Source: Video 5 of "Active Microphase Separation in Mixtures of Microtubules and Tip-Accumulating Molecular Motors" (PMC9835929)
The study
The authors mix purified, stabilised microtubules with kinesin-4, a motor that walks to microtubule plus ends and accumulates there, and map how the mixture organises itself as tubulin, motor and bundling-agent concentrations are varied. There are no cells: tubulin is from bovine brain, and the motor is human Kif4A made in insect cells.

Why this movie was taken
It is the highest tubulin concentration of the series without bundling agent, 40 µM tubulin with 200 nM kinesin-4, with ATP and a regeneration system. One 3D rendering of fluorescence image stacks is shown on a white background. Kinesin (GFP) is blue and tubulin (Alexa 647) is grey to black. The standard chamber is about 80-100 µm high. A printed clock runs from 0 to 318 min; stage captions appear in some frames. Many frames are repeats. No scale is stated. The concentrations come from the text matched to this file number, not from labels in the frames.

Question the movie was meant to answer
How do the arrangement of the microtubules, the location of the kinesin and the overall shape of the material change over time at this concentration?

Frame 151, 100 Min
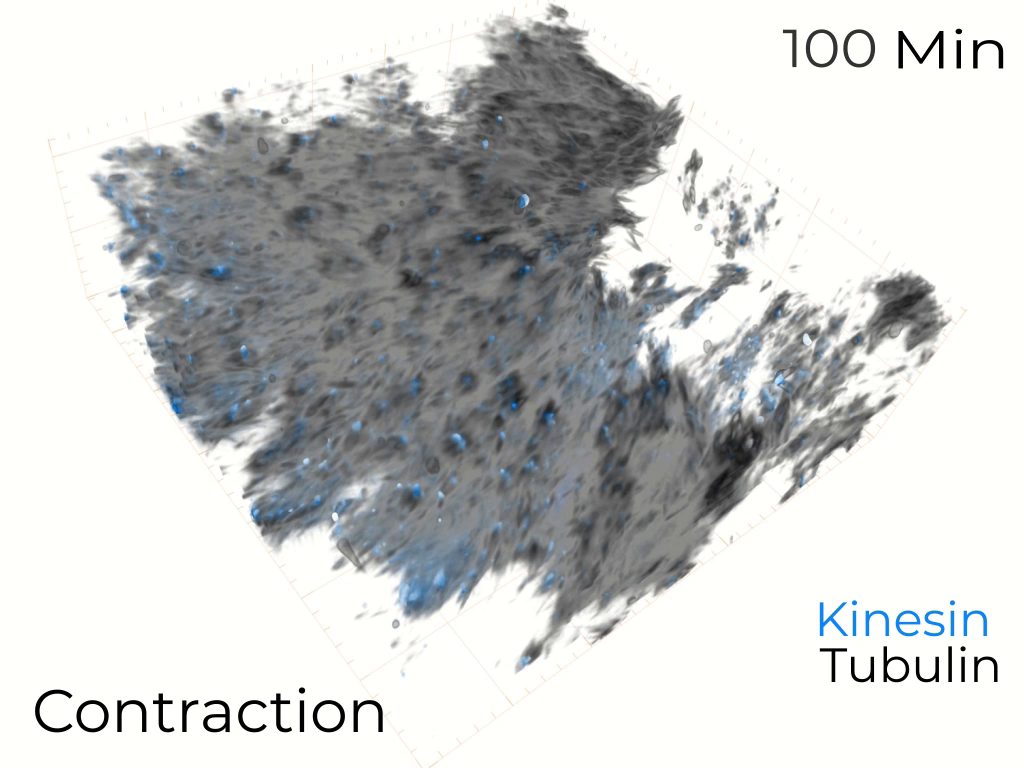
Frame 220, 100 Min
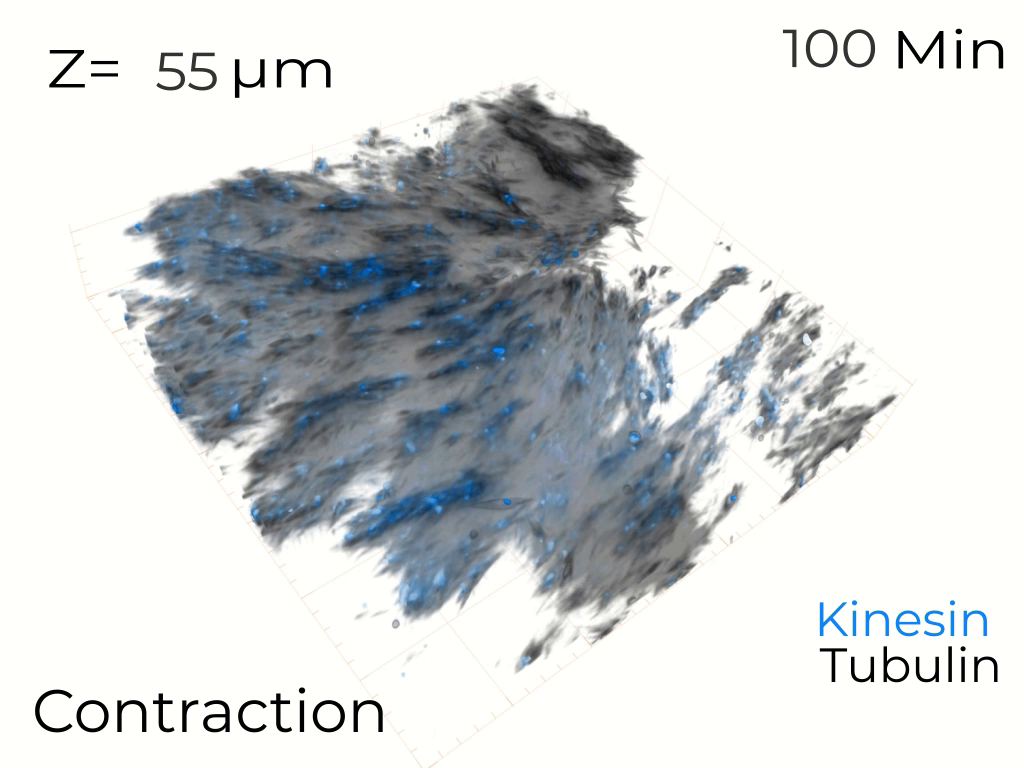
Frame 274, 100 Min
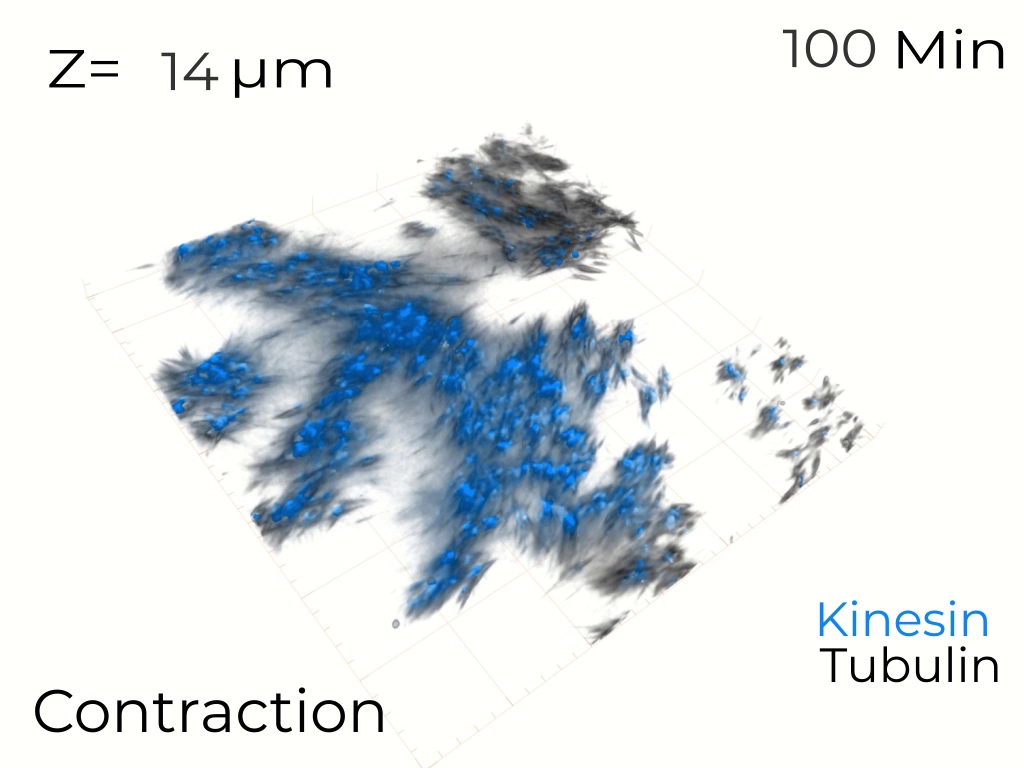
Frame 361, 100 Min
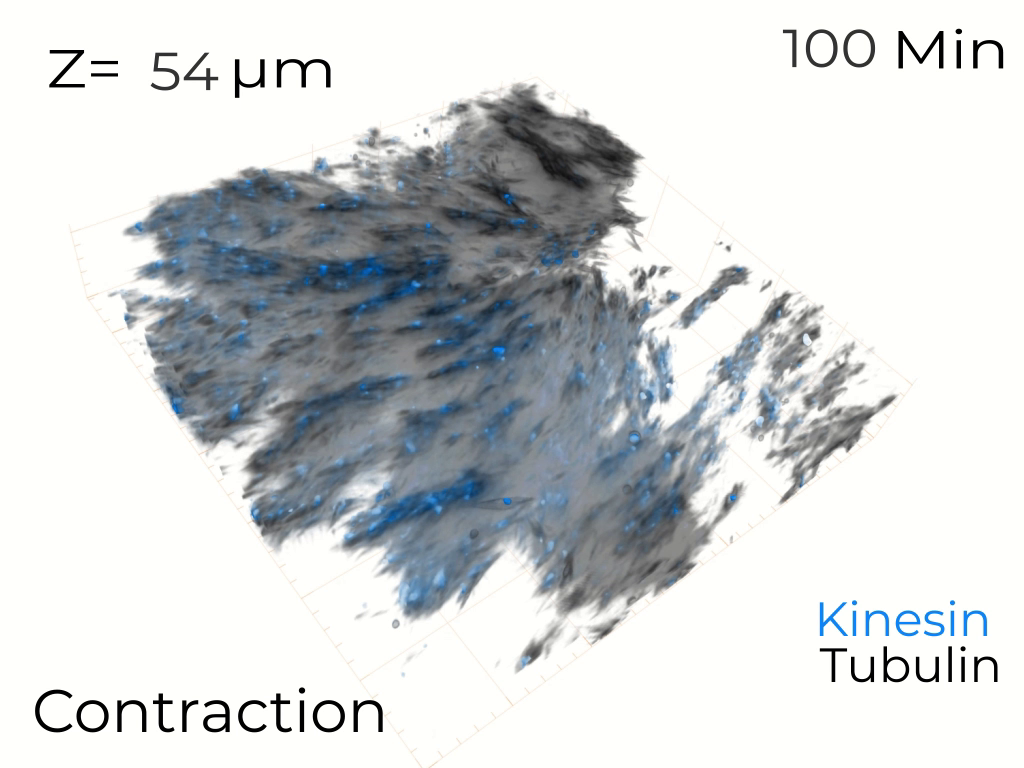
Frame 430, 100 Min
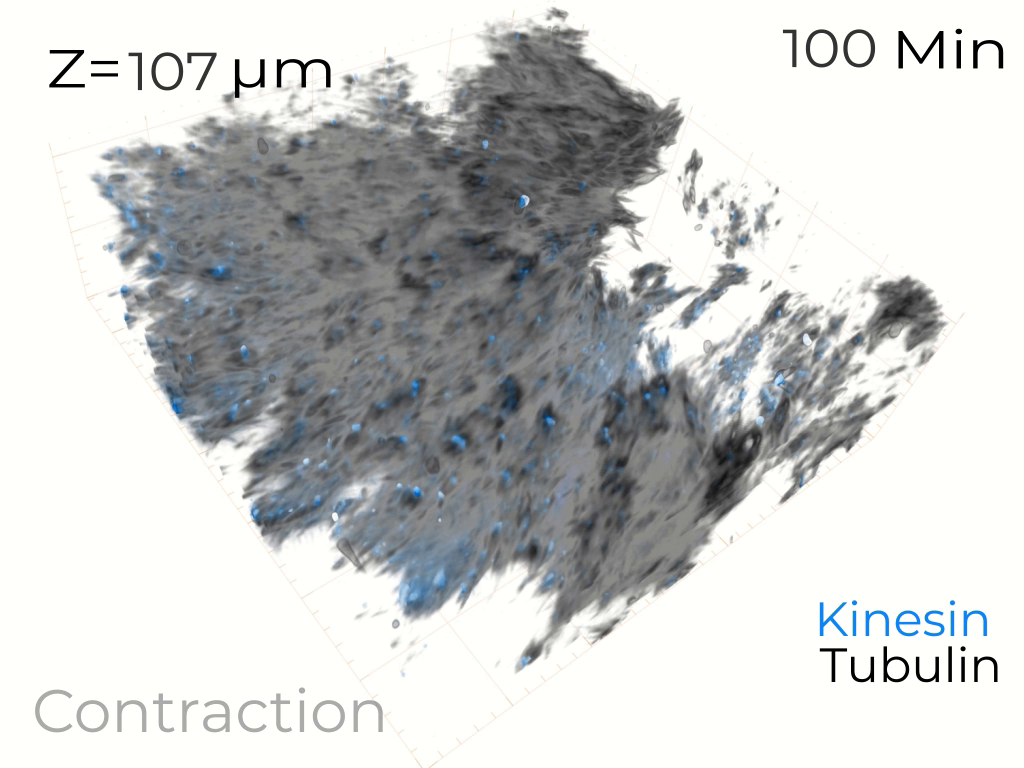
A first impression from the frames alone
A filled network turns into a hollow, kinesin-lined shell. Seen: at 100 min the mid-depth section is a nearly continuous mass of tubulin streaks holding kinesin patches. At 160 min a similar section has a sharp kinesin ribbon along much of its edge, dense microtubules outside it and a paler interior with scattered kinesin clumps. Inference: plus ends do not simply collapse to a centre. Local plus-end cores may have joined edge to edge while their minus-end fringes were pushed outward, opening a motor-lined space. This resembles cavitation or domain coarsening rather than simple shrinkage. Splayed minus ends and the free outer surface may select the inside-out arrangement. The intermediate sections are not shown.

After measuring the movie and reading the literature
Motor-lined skin forms on a shrinking microtubule mass
In one sample, between 100 and 160 minutes a shrinking clump of microtubules gains a skin with motors inside and a microtubule brush outside; nothing shows that its paler middle is an opened cavity, and the paper already describes the skin.

First, what is missing. This is one sample, the movie has no cuts between 100 and 160 min, and it is a rendering without raw intensities. Polarity, interior density and mechanism are therefore untested here.

The reader saw a streaky mass at 100 min become, by 160 min, a body edged with kinesin. Along the front-facing edge this holds: kinesin with darker tubulin outside than inside appears in 37-41 of 74 columns at 160 min, against 0-1 of 69-70 at 100 min. A profile gives the order pale interior, kinesin, dense microtubules, empty fluid, though part of the dense zone is side wall seen obliquely. Around the whole outline the test goes the other way: bright kinesin lies within 40 px on 30% of the edge but on 42% of interior control lines. Kinesin brightens throughout, and this movie alone does not prove a complete rim.

The word hollow is not earned. Away from kinesin the interior is nearly the same grey as at 100 min (R 123 against 112), while empty fluid is near 255. The grey saturates with depth, so it shows neither a lumen nor a full gel.

Cavitation predicts that a space opens. The outline instead falls by about 10%, with a small pause on the way, as surface kinesin rises, and the paper plots falling volume from 140 min. Its slices show a fringe and thin rim round a still filled interior at 140 min, paler by 180-220 min. Later a motor-lined pocket closes as two sheets zip together. This fits the reader's second refutation, a ribbon on an existing surface, without excluding a small internal space.

A shell also forms at 10 uM in Video 4, 1 of 3 other movies opened. Its apparent interior loss coincides with a display change and partly reverses later, and the paper plots constant interior density there. It does measure interior-to-surface flux at 10 uM, mechanism unknown.

My explanation, inferred at about 80% for these two conditions only, is a skin of plus-end-in microtubules assembling on the surface of a contracting condensate. Sideways merging of surface patches may complete it, but patch counts do not show this.

The nearest paper opened is the source itself, whose text and Fig. 6 report a monolayer enveloping these condensates. What is left is small: whether the interior at 40 uM loses tubulin. Raw intensities would settle it.

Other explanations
1. Cavitation: cores fuse, fringes are pushed outward and a fluid lumen opens. About 5%. For: paler, smoother interior with kinesin clumps. Against: outline and volume fall; the rim surrounds a filled interior at 140 min; in Fig. 6(e), 210-270 min, a motor-lined pocket closes into a bilayer. Shrinkage alone does not exclude a small internal space.
2. Skin grows by sideways merging of surface clusters. About 30%, as a route inside the best explanation, not exclusive of it. For: separate patches at 113-137 min, then a more continuous skin. Against: patch count has no clean decline (115, 78, 115 at frames 449, 485, 503); clusters were not tracked.
3. Rendering or general kinesin brightening makes it look like a rim. About 15% for this movie taken alone, less with the paper's slices. For: grey saturates, side wall is in view, edge kinesin is not above interior control. Against: order along the front edge is absent at 100 min by the same measure; true slices show the rim.

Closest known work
PMC9835929 (source, opened): same experiment, same monolayer envelope. Differs only in calling it a monolayer-covered condensate rather than a hollow shell, and in not plotting interior density at 40 uM, which is all that is left as new.
PMC4764591 (passages opened): dynein clustering of minus ends contracts stabilised microtubule networks in Xenopus extract, with density inhomogeneities and constant final density. Opposite ends are clustered; the passages read describe no motor-lined skin.
PMC10014072 and PMC12516129 (openings of abstracts only): motor-microtubule assemblies; plus-end-centred asters in egg extract. No enclosing sheet in the parts seen.
Searches for theory of motor-filament bilayers and foams returned none in this collection.

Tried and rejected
Interior grey as tubulin density: rejected, grey saturates with depth. Depth-from-outline profile: the oblique view mixes in side wall. Edge-normal kinesin against interior control lines: came out against a rim-specific excess, at both 40 and 90 px; kept as a negative. Surface patch counts as a merging test: no clean trend. Video 4 rim/core ratio as a size of depletion: confounded by rescaling, and core signal rises later. A check failed halfway on a missing even frame; 100 min labels were read in a check. My first draft called frames 547 and 637 independent sections; they are the same stack, so that was withdrawn.

